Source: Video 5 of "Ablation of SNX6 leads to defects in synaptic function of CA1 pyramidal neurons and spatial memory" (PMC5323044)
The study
The authors ask what SNX6, a protein known as a cargo adaptor for the dynein-dynactin motor, does in neurons of the mouse central nervous system. They combine knockout mice, behaviour tests, electrophysiology, biochemistry and imaging of cultured neurons.

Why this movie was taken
It belongs to a set of live recordings in which tagged SNX6 is imaged together with different postsynaptic proteins in dendrites. Here the partner is GluN1, a subunit of the NMDA receptor. Cultured mouse hippocampal neurons were co-transfected with GluN1-EGFP (green) and mCherry-SNX6 (red) and imaged live by TIRF microscopy at 37°C; no knockout or drug is mentioned for this movie. Three panels show the same dendrite: merge (left), GluN1-EGFP (middle), mCherry-SNX6 (right). White arrowheads were added by the authors to mark positions along the dendrite. Acquired at 2 frames/s; the printed clock runs from 0 to 45 s. Scale bar 1 µm. Which end faces the cell body is not stated.

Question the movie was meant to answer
How do the GluN1 and SNX6 signals behave over time in the dendrite, and how do they relate to each other?

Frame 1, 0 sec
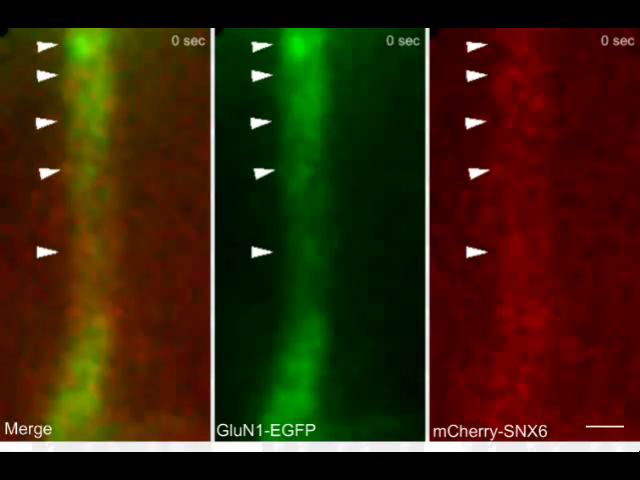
This dendrite segment has to keep its synapses supplied with NMDA receptors, and GluN1 is the subunit every one of those receptors needs. In neurons generally, GluN1 sits in several pools: ER, moving vesicles and endosomes, and surface membrane. Motors carry the vesicles along microtubules, which have mixed polarity in dendrites, so dynein can move cargo either way. SNX6, an SNX-BAR protein, binds curved endosomal membrane and the dynactin subunit p150Glued, so it could link a cargo to dynein. If it does so for GluN1 carriers, the two proteins should travel together as shared puncta; if not, they should move independently.

At the start, GluN1-EGFP fills the shaft unevenly, with one compact accumulation at the uppermost arrowhead, a dimmer middle stretch and a richer region where the shaft bends. The smooth part is probably ER or surface receptor, though TIRF would also dim any stretch lying farther from the coverslip. mCherry-SNX6 is weak and grainy along the same shaft, as expected for a largely cytosolic pool with some on small membranes, but its grains barely exceed the noise. The GluN1 accumulation has no clear SNX6 counterpart, and overlap within so thin a shaft does not show a shared carrier. Only coordinated movement could.

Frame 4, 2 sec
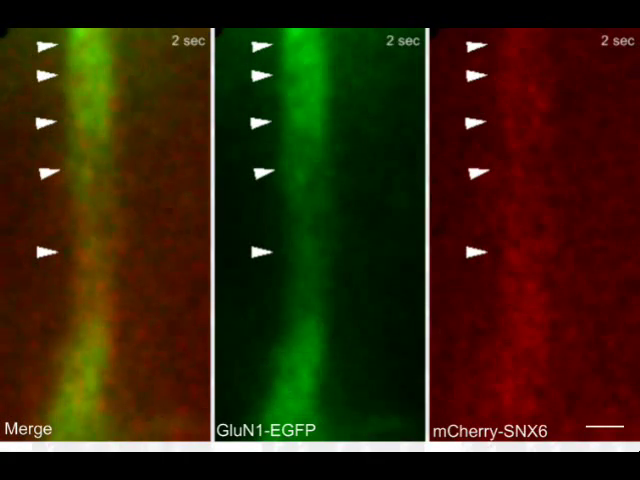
The GluN1 accumulation at the uppermost arrowhead behaves as a mobile pool rather than a fixed cluster. It shifts about 0.3 µm toward the upper edge of the field in the first second and a further 0.1 µm by 2 s, where the edge of view begins to cut it off. A motor-driven carrier covers such distances easily, and the orderly drift argues against fusion or dispersal, although part of the dimming could be a shift out of the thin TIRF layer. With the cell-body end unknown, the direction does not identify the motor.

The rest of the GluN1 pool holds its pattern, rich above and at the bend and dim between, which fits ER or surface receptor that exchanges slowly over microns. SNX6 grains rearrange from second to second without any one being traceable, and none clearly accompanies the moving GluN1 signal. At this signal level, that does not rule out SNX6 on the carrier; no co-transport is shown yet.

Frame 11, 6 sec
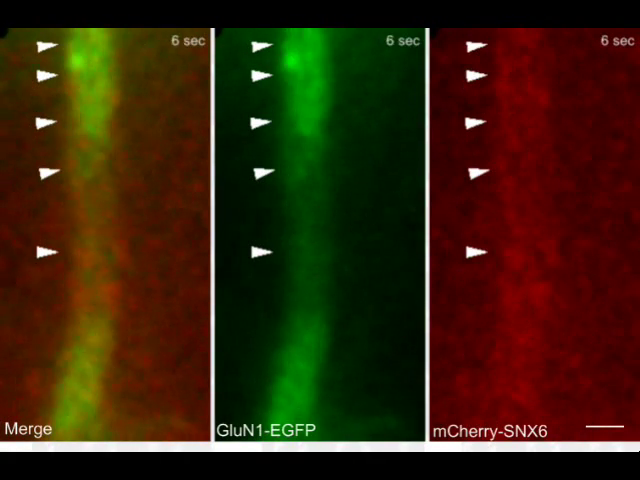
The receptor carrier turns round and comes back into this stretch of dendrite. From 2 to 4 s its GluN1 signal lingers at the edge of view, then it lies level with the first arrowhead at 5 s and stands out as a bright punctum between the two uppermost arrowheads at 6 s. That is about 0.8 µm in 2 s, or 0.4 µm/s, along the dendrite's arrowhead-facing margin and opposite to its first drift. This is probably one vesicle or endosome reversing, because the signal at the edge was never wholly lost, though one carrier leaving as another entered cannot be excluded. Vesicles carrying both dynein and kinesin pause and reverse without any added regulator (PMC10662051), so a reversal needs no special cue.

SNX6 forms no punctum that the eye can pick out, but at the carrier it is about 15% above that margin's usual level at both 5 and 6 s. Each value is within about twice its flicker, so it counts only if the excess keeps moving with the GluN1.

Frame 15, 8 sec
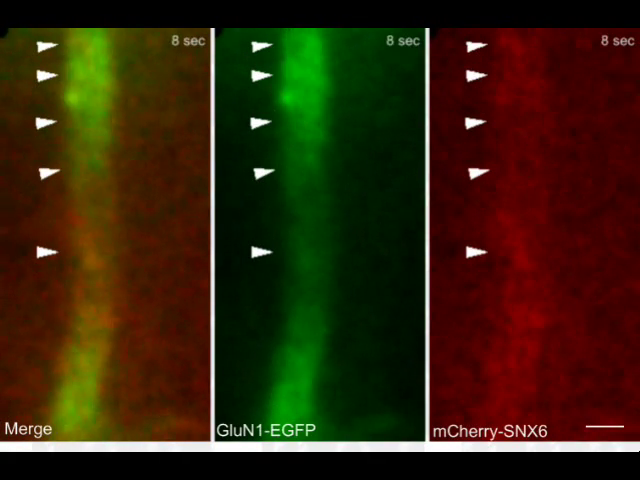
The GluN1 punctum now makes a sustained run as a receptor carrier. It stays compact as it travels along the dendrite's margin toward the bend, level with the second arrowhead at 7 s and between the second and third at 8 s. That is about 0.9 µm in 2 s, or just under 0.5 µm/s, within the range known for both dynein and kinesins on microtubules. Successive steps the same way make free diffusion of a vesicle unlikely, and a spot that moves without spreading argues against fusion. Against the dimmer shaft it crosses, its contrast stays as high at 8 s as at 7 s.

SNX6 still shows no bright punctum, yet at each place the carrier occupies it is raised by roughly 10–20%, as it was at 5 and 6 s. That fits a small amount of SNX6 riding on the carrier. Leakage of the much brighter EGFP is the main alternative, but the equally bright GluN1 accumulation at 0 s had no comparable SNX6 signal. Directed GluN1 transport is supported, and weak SNX6 on the carrier is now plausible.

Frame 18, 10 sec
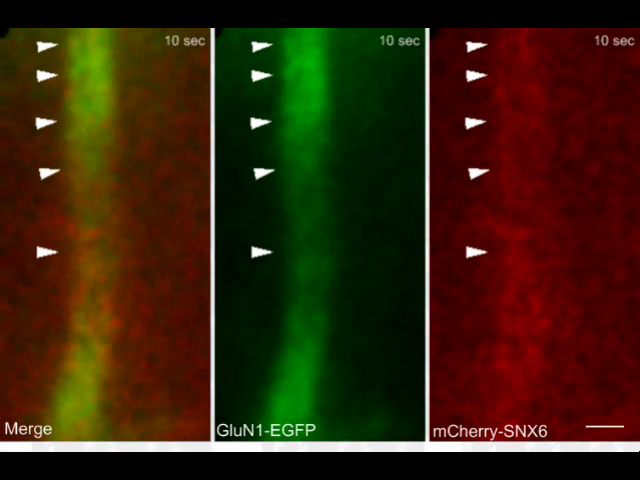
The GluN1 carrier runs on to the third arrowhead and then becomes very faint. At 9 s it is still a spot on the same margin, just short of the third arrowhead and about 0.4 µm beyond its 8 s position, so it has kept its speed. At 10 s only a trace remains, level with or just past the arrowhead. It most likely sank in the thin TIRF layer. Fusion that released receptor into the surface membrane is the alternative, but no flash or spreading marks it, and the smooth GluN1 pool keeps its pattern.

SNX6 is again raised by nearly a fifth at the carrier at 9 s. Over 5–9 s its excess averages about 17% and appears only where the carrier is at each moment: the same places are at their usual level a second before and after. No comparable moving excess occurs elsewhere along this margin, so some SNX6 probably rides on the carrier, although it is too weak to see as a punctum. The excess is no longer detectable at 10 s, when GluN1 itself has nearly gone. A brief brighter SNX6 streak near the lowest arrowhead is flicker away from the carrier.

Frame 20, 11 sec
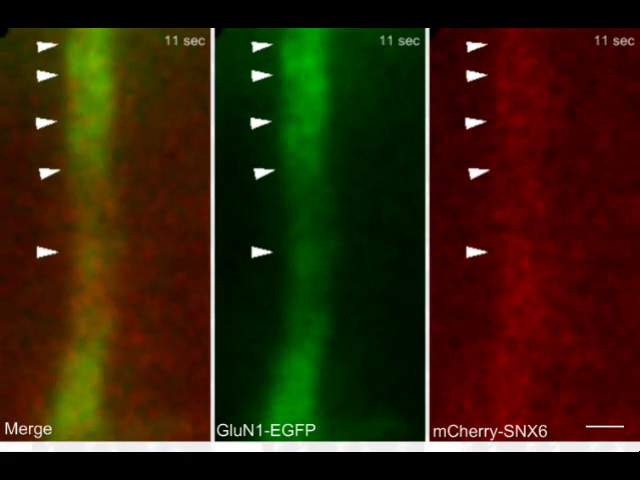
The GluN1 carrier is faintly traceable again and is still heading for the bend. At 11 s it is a weak spot on the same margin about 0.4 µm past the third arrowhead, so its signal fell when it faded but its progress did not end there.

The smooth receptor pool also changes. GluN1 rises by about 10% in the core of the shaft between the third and fourth arrowheads, and similarly level with the fifth, while the dim stretch between those two sites hardly changes. The rise appears within one second and is broad, with no compact peak, so it is separate from the carrier on the margin. ER or surface receptor shifting closer to the coverslip could produce it; delivery by one carrier could not reach both places at once. Whether it lasts will decide between that and fluctuation.

SNX6 shows no excess at the carrier here. Its streak near the lowest arrowhead is gone and the grain has rearranged, which supports reading that streak as flicker.

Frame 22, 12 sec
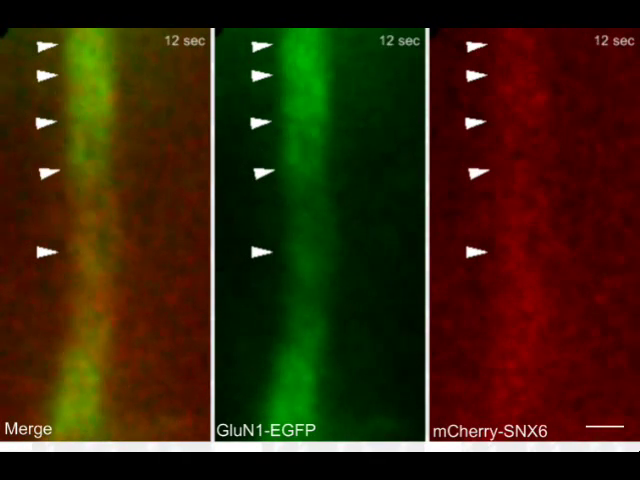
The GluN1 carrier keeps advancing along the dendrite's margin, though only as a faint spot. At 12 s it lies a little under 1 µm past the third arrowhead and short of the fourth, about 0.5 µm beyond its 11 s position. It has therefore resumed, or never lost, its run at roughly 0.5 µm/s, and its dimness probably reflects depth in the TIRF layer.

The broad GluN1 rise that appeared at 11 s between the third and fourth arrowheads and level with the fifth persists, so it was a real shift of the smooth pool and not a one-second flicker. It still has no compact core and does not travel with the carrier. The dim stretch between and the rich bend keep their pattern, as expected of ER or surface receptor.

SNX6 rearranges its grain again and is no higher at the carrier than elsewhere on that margin. The SNX6 seen with the carrier at 5–9 s may have left it or may now be too deep and weak to detect, since the GluN1 itself is much fainter.

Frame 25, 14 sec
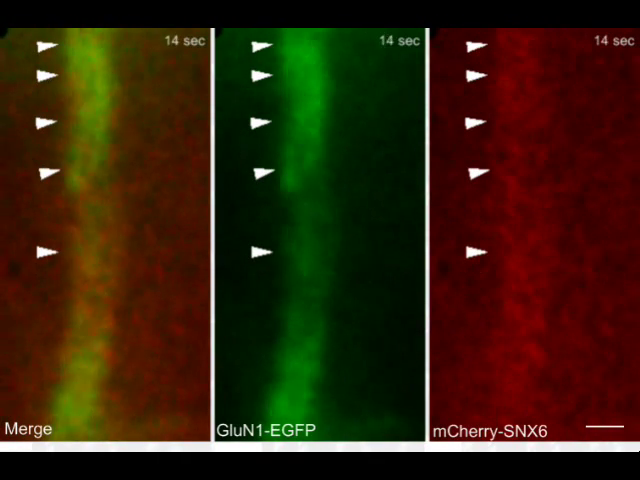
The GluN1 carrier brightens again and slows as it passes the fourth arrowhead. Its GluN1 gathers on the dendrite's margin beside that arrowhead at 13 s, then forms a slightly elongated punctum centred about 0.15 µm beyond it at 14 s. It has come some 1.7 µm from its 9 s position on the same margin, passing through the faint spots at 11 and 12 s, so it is very probably the same carrier. Its average since 9 s is about 0.35 µm/s, and the last two steps are near 0.3 µm/s each. Return as a compact spot argues against fusion where it faded. In vesicles built with dynein and kinesin, elongation accompanies a pause in which the two pull against each other (PMC10662051); the shape here might mean the same.

SNX6 shows a thin streak close to the punctum at 14 s, but other grains are as bright, and the level at the carrier itself is within normal flicker at 13 and 14 s. The excess seen at 5–9 s is therefore not detected here.

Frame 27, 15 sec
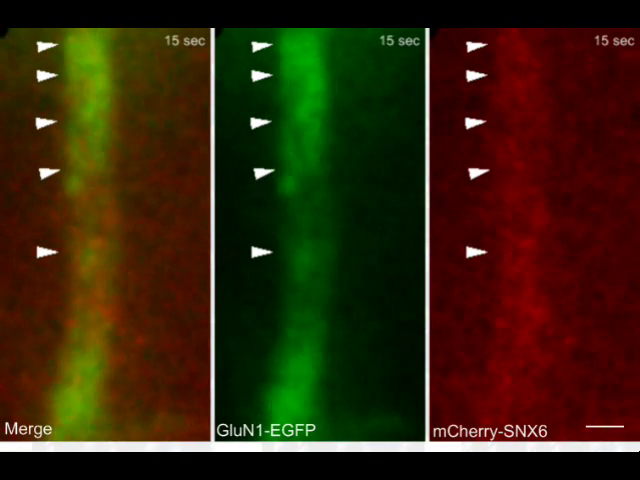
The GluN1 carrier comes nearly to a stop just past the fourth arrowhead. From 14 to 15 s it advances by about 0.2 µm along the dendrite's margin, well below its earlier 0.5 µm/s, while rounding up and standing out more clearly from the shaft. Slowing like this fits a stop-and-go carrier whose motors have detached or are pulling against each other, or one tethered briefly near the membrane. Docking before fusion is possible, but the receptor has not spread.

SNX6's thin streak beside the carrier is gone although the GluN1 punctum remains, so that match was probably flicker. Farther along, GluN1 strengthens inside the shaft level with the fifth arrowhead. This pool has been mildly raised since 11 s while the carrier is still behind, so it is separate from the carrier and lies in the shaft's core. A brighter SNX6 grain lies close by, but one frame cannot show whether the two share a membrane.

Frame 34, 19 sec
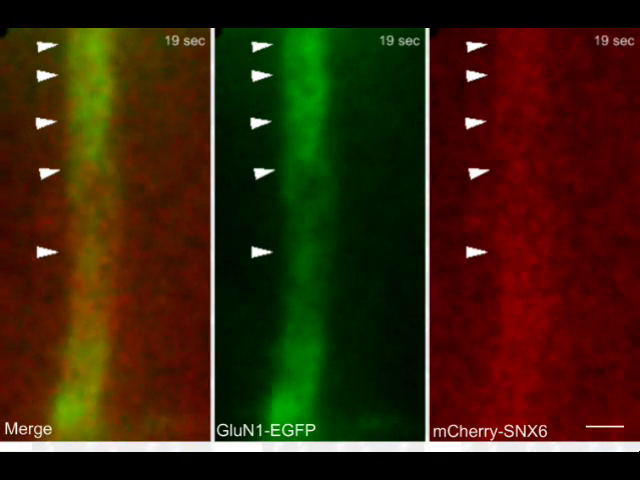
The GluN1 carrier stands still about 0.3 µm past the fourth arrowhead from 15 to 17 s, then creeps forward and fades. It is blurred at 17 s, shows again at 18 s as a small elongated spot about 0.1 µm farther toward the bend, and at 19 s is a weak spot some 0.5 µm past the arrowhead. Such a pause followed by slow creep fits a vesicle held by opposing motors or a tether while it shifts in depth within the TIRF layer. Its persistence makes fusion at 17 s unlikely, and no receptor spreads from it at 19 s.

The mild GluN1 enrichments in the shaft's core, between the third and fourth arrowheads and level with the fifth, stay in place throughout, as a slowly exchanging pool should. At the bend, GluN1 looks more concentrated at 19 s, but its blocky edge makes a new cluster uncertain.

SNX6 forms no punctum with the stalled carrier and on average is no higher there than elsewhere on the margin. An SNX6 excess as large as that at 5–9 s would have been detectable, so it was lower here. The SNX6 grain near the fifth arrowhead at 15 s does not advance.

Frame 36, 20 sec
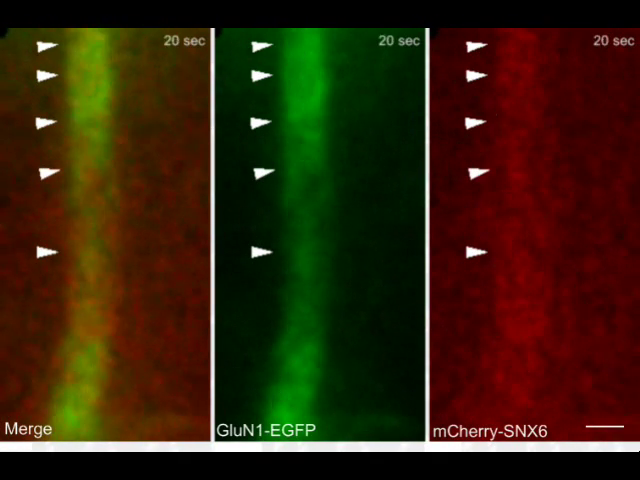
The GluN1 carrier resumes a slow advance after its long pause. At 20 s it is only a weak spot on the margin, about 0.7 µm past the fourth arrowhead and 0.2 µm beyond its 19 s position. That is slower than its early run, and its low contrast suggests that it lies deeper in the TIRF layer. No receptor spreads where it had paused, so docking there did not lead to visible fusion. The apparent cluster at the bend has softened into the rich pool already there, so it was probably not newly delivered receptor.

SNX6 looks somewhat denser 1 to 2 µm beyond the fifth arrowhead, but as a patch spanning the whole shaft with an abrupt lower edge, not as a punctum. A cytosolic pool in a thicker or closer stretch of dendrite could look like this, as could coding of a weak signal. GluN1 is modest there and rises only past the patch, at the bend, and the carrier is still well short of it, so the patch gives no evidence of a shared carrier.

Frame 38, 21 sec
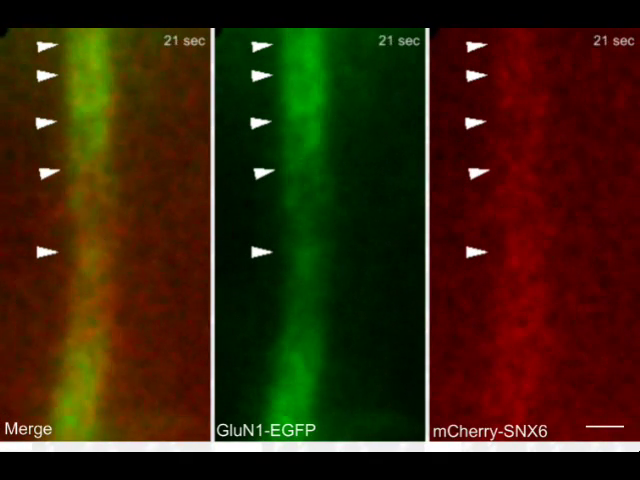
The GluN1 carrier creeps on along the dendrite's margin as a faint spot. At 21 s it lies roughly 0.75 µm past the fourth arrowhead, less than 0.1 µm beyond its 20 s position, so it is still slow or held between short steps. The GluN1 signal inside the shaft level with the fifth arrowhead is a different pool: it is broad, lies away from the margin and has been raised since 11 s. GluN1 between the third and fourth arrowheads also stays above its early level. Both therefore look like lasting local shifts in ER or surface receptor and not the carrier arriving.

SNX6 no longer forms an abruptly edged patch. It runs as a grainy, continuous signal from the fifth arrowhead through the bend, as expected of a largely cytosolic pool, so the edge at 20 s was probably coding. SNX6 is also slightly brighter near the interior GluN1 pool, but without a punctum in either channel this is only overlap. At the carrier itself SNX6 is at its usual level.

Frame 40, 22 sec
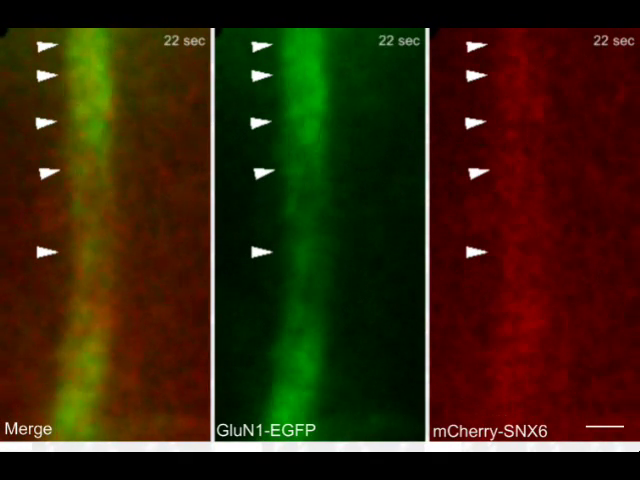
The GluN1 carrier picks up again and is now about 1 µm past the fourth arrowhead. Still faint, it has moved roughly 0.25 µm along the margin since 21 s. Between 18 and 22 s it averaged near 0.15 µm/s, as expected of a vesicle alternating short steps with pauses, and its fate after the stall is no longer open: it travelled on and did not fuse there. The mild GluN1 rises in the shaft's core weaken only slightly, so they remain a slow change in the ER or surface pool.

SNX6 again looks denser about 1 to 2 µm beyond the fifth arrowhead, where the 20 s patch lay. Its return suggests that a standing local enrichment may be real even if the 20 s edge was coding: perhaps more cytosol near the coverslip there, or a group of small SNX6-bearing endosomes. It spans the shaft in faint bands with no compact spot, stays in place and lies well ahead of the carrier. SNX6 is not raised at the carrier itself.

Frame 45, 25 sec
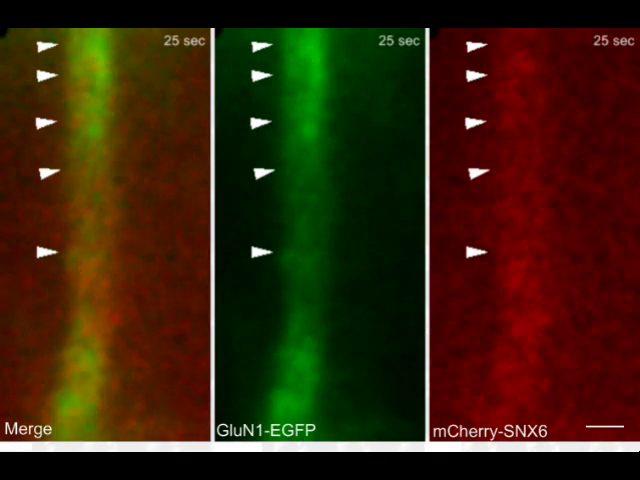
The GluN1 carrier makes a second fast run and reaches the fifth arrowhead. It is a smear along the margin at 23 s, a compact bulge level with the fifth arrowhead at 24 s, and about 0.1 µm past it at 25 s. From 22 to 24 s it covered close to 1 µm, or 0.5 µm/s, the same speed as its first run, and then slowed. The smear fits movement during the exposure. Equal speeds on either side of a long pause suggest that the motors were intact and that something held the carrier, though rebinding of detached motors would look the same. GluN1 also brightens briefly between the two uppermost arrowheads at 24 s, then blurs into the rich upper pool without traceable movement.

SNX6 stays enriched inside the shaft from just beyond the fifth arrowhead to about 2 µm past it, which supports a standing local pool. It is also raised about 10–15% at the carrier at 24–25 s, but brighter SNX6 grains lie about 0.4 µm away inside the shaft, so this overlap is only suggestive of SNX6 on the carrier.

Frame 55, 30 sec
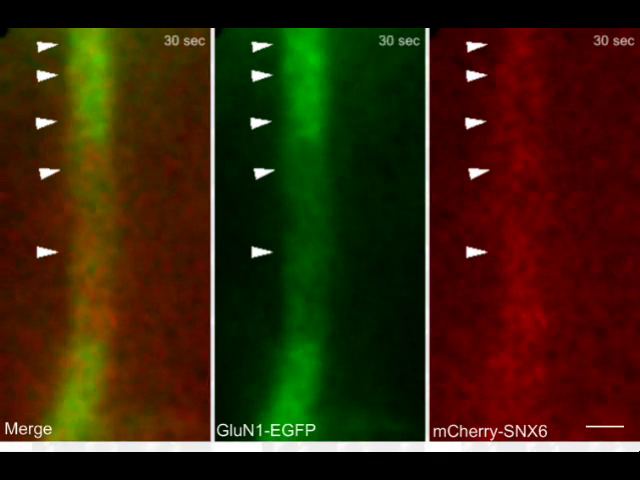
The GluN1 carrier passes the fifth arrowhead and slows to a second stall. It is about 0.4 µm beyond the arrowhead at 26 s and 0.6 µm at 27 s, then stays near 0.5 µm through 30 s, growing fainter on the same margin. A pause with fading again fits a held vesicle sinking in the TIRF layer, and no spreading suggests fusion. The raised GluN1 between the third and fourth arrowheads has fallen back to its early level by 27 s. A small bright GluN1 edge just past the third arrowhead at 26–27 s blends back without advancing.

SNX6 shows its most consistent feature so far: an enrichment about 1.7 µm beyond the fifth arrowhead, toward the margin away from the arrowheads, recurring at nearly the same place from 26 to 30 s. It might be a stationary endosome cluster, or locally thicker cytoplasm. A second SNX6 grain stands out at 26 s about as far along as the carrier but some 0.5 µm away across the shaft, so it is not on it. At the stalled carrier SNX6 is at its usual level, and the standing pool lies over 1 µm ahead.

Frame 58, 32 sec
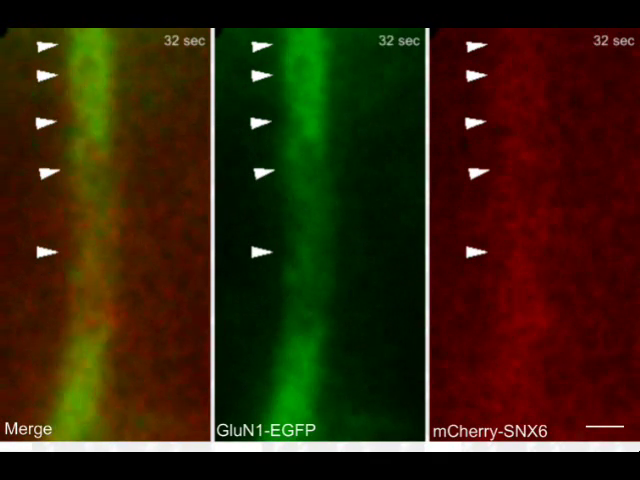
SNX6 holds its local pool in place and briefly concentrates it. At 31 s the enrichment beyond the fifth arrowhead tightens into a small bright spot toward the margin facing away from the arrowheads, the highest SNX6 contrast so far, then broadens into a dimmer patch by 32 s. Throughout, it stays about 1.5 to 1.8 µm past that arrowhead, with no net travel. A stationary endosome cluster or tubule recruiting SNX6 could do this, and the compactness at 31 s slightly favours it over thicker cytoplasm. The SNX6 signal and its background both dip across the field at 32 s, so the broadening need not mean release from membrane.

The GluN1 carrier remains stalled on the opposite margin, a faint spot about 0.5 µm past the fifth arrowhead, and SNX6 there is at its usual level. The SNX6 spot thus lies more than 1 µm ahead of it, in the stretch where GluN1 is dim, and looks separate from any receptor carrier. GluN1 brightens at the bend at 31 s and is lower again at 32 s, while the dim stretch past the fourth arrowhead gains a little.

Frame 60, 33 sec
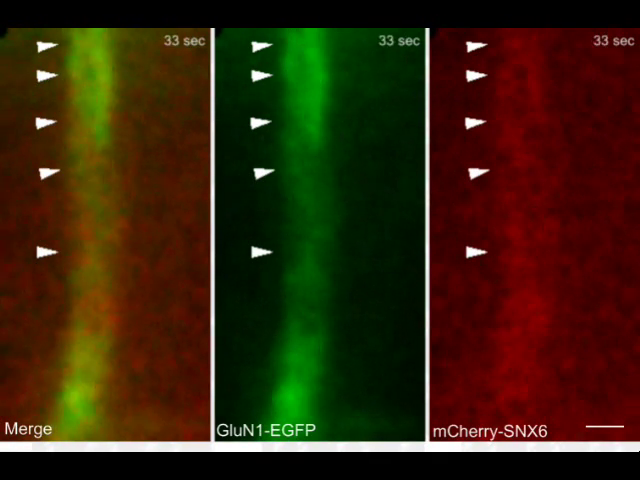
A compact GluN1 pool stands out at the bend at 33 s, about 3.8 µm past the fifth arrowhead. It is rounded and clearly brighter than the rich pool around it, and a weaker brightening was already there at 31 s, so it was building at this site before it became compact. It could be a receptor-laden endosome, or ER, rising into the TIRF layer. It is not the carrier followed so far: that carrier is still visible as a faint spot on the margin, only about 0.7 µm past the fifth arrowhead. A second carrier entering from beyond the bend fits as well, and persistence or movement is needed to decide.

The slight GluN1 gain just past the fourth arrowhead persists, so the smooth pool is slowly filling the dim stretch.

SNX6 remains enriched as a broad patch about 1.4 µm past the fifth arrowhead, roughly 2.4 µm short of the bend spot. SNX6 is only grainy at the spot itself, and overlap in one frame does not show a shared carrier.

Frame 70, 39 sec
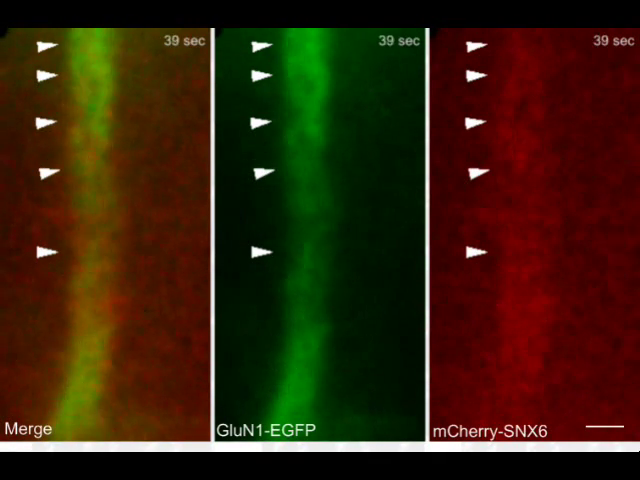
The receptor pool at the bend stays put and gradually loses its compactness, so it does not behave as a travelling carrier within view. GluN1 remains brightest there at 34–36 s, is broader and dimmer by 37 s, and is nearly even by 39 s. An endosome or ER element that sank out of the TIRF layer could do this, as could membrane fusion followed by receptor spreading. Fusion is less favoured because the softening takes seconds, with no flash or clear spreading front.

The GluN1 carrier, meanwhile, barely moves: it is a faint spot on the margin about 0.8 µm past the fifth arrowhead, creeping at well under 0.1 µm/s. This resembles tethering or a lasting hold by opposing motors more than transport.

SNX6 recurs as a small bright grain 1.7–2 µm past the fifth arrowhead, at the margin away from the arrowheads, at 34 and 36–38 s, then broadens by 39 s. SNX6 has also risen between the third and fourth arrowheads, where it was low at the start. Neither pool travels with the carrier, which has no SNX6 excess.

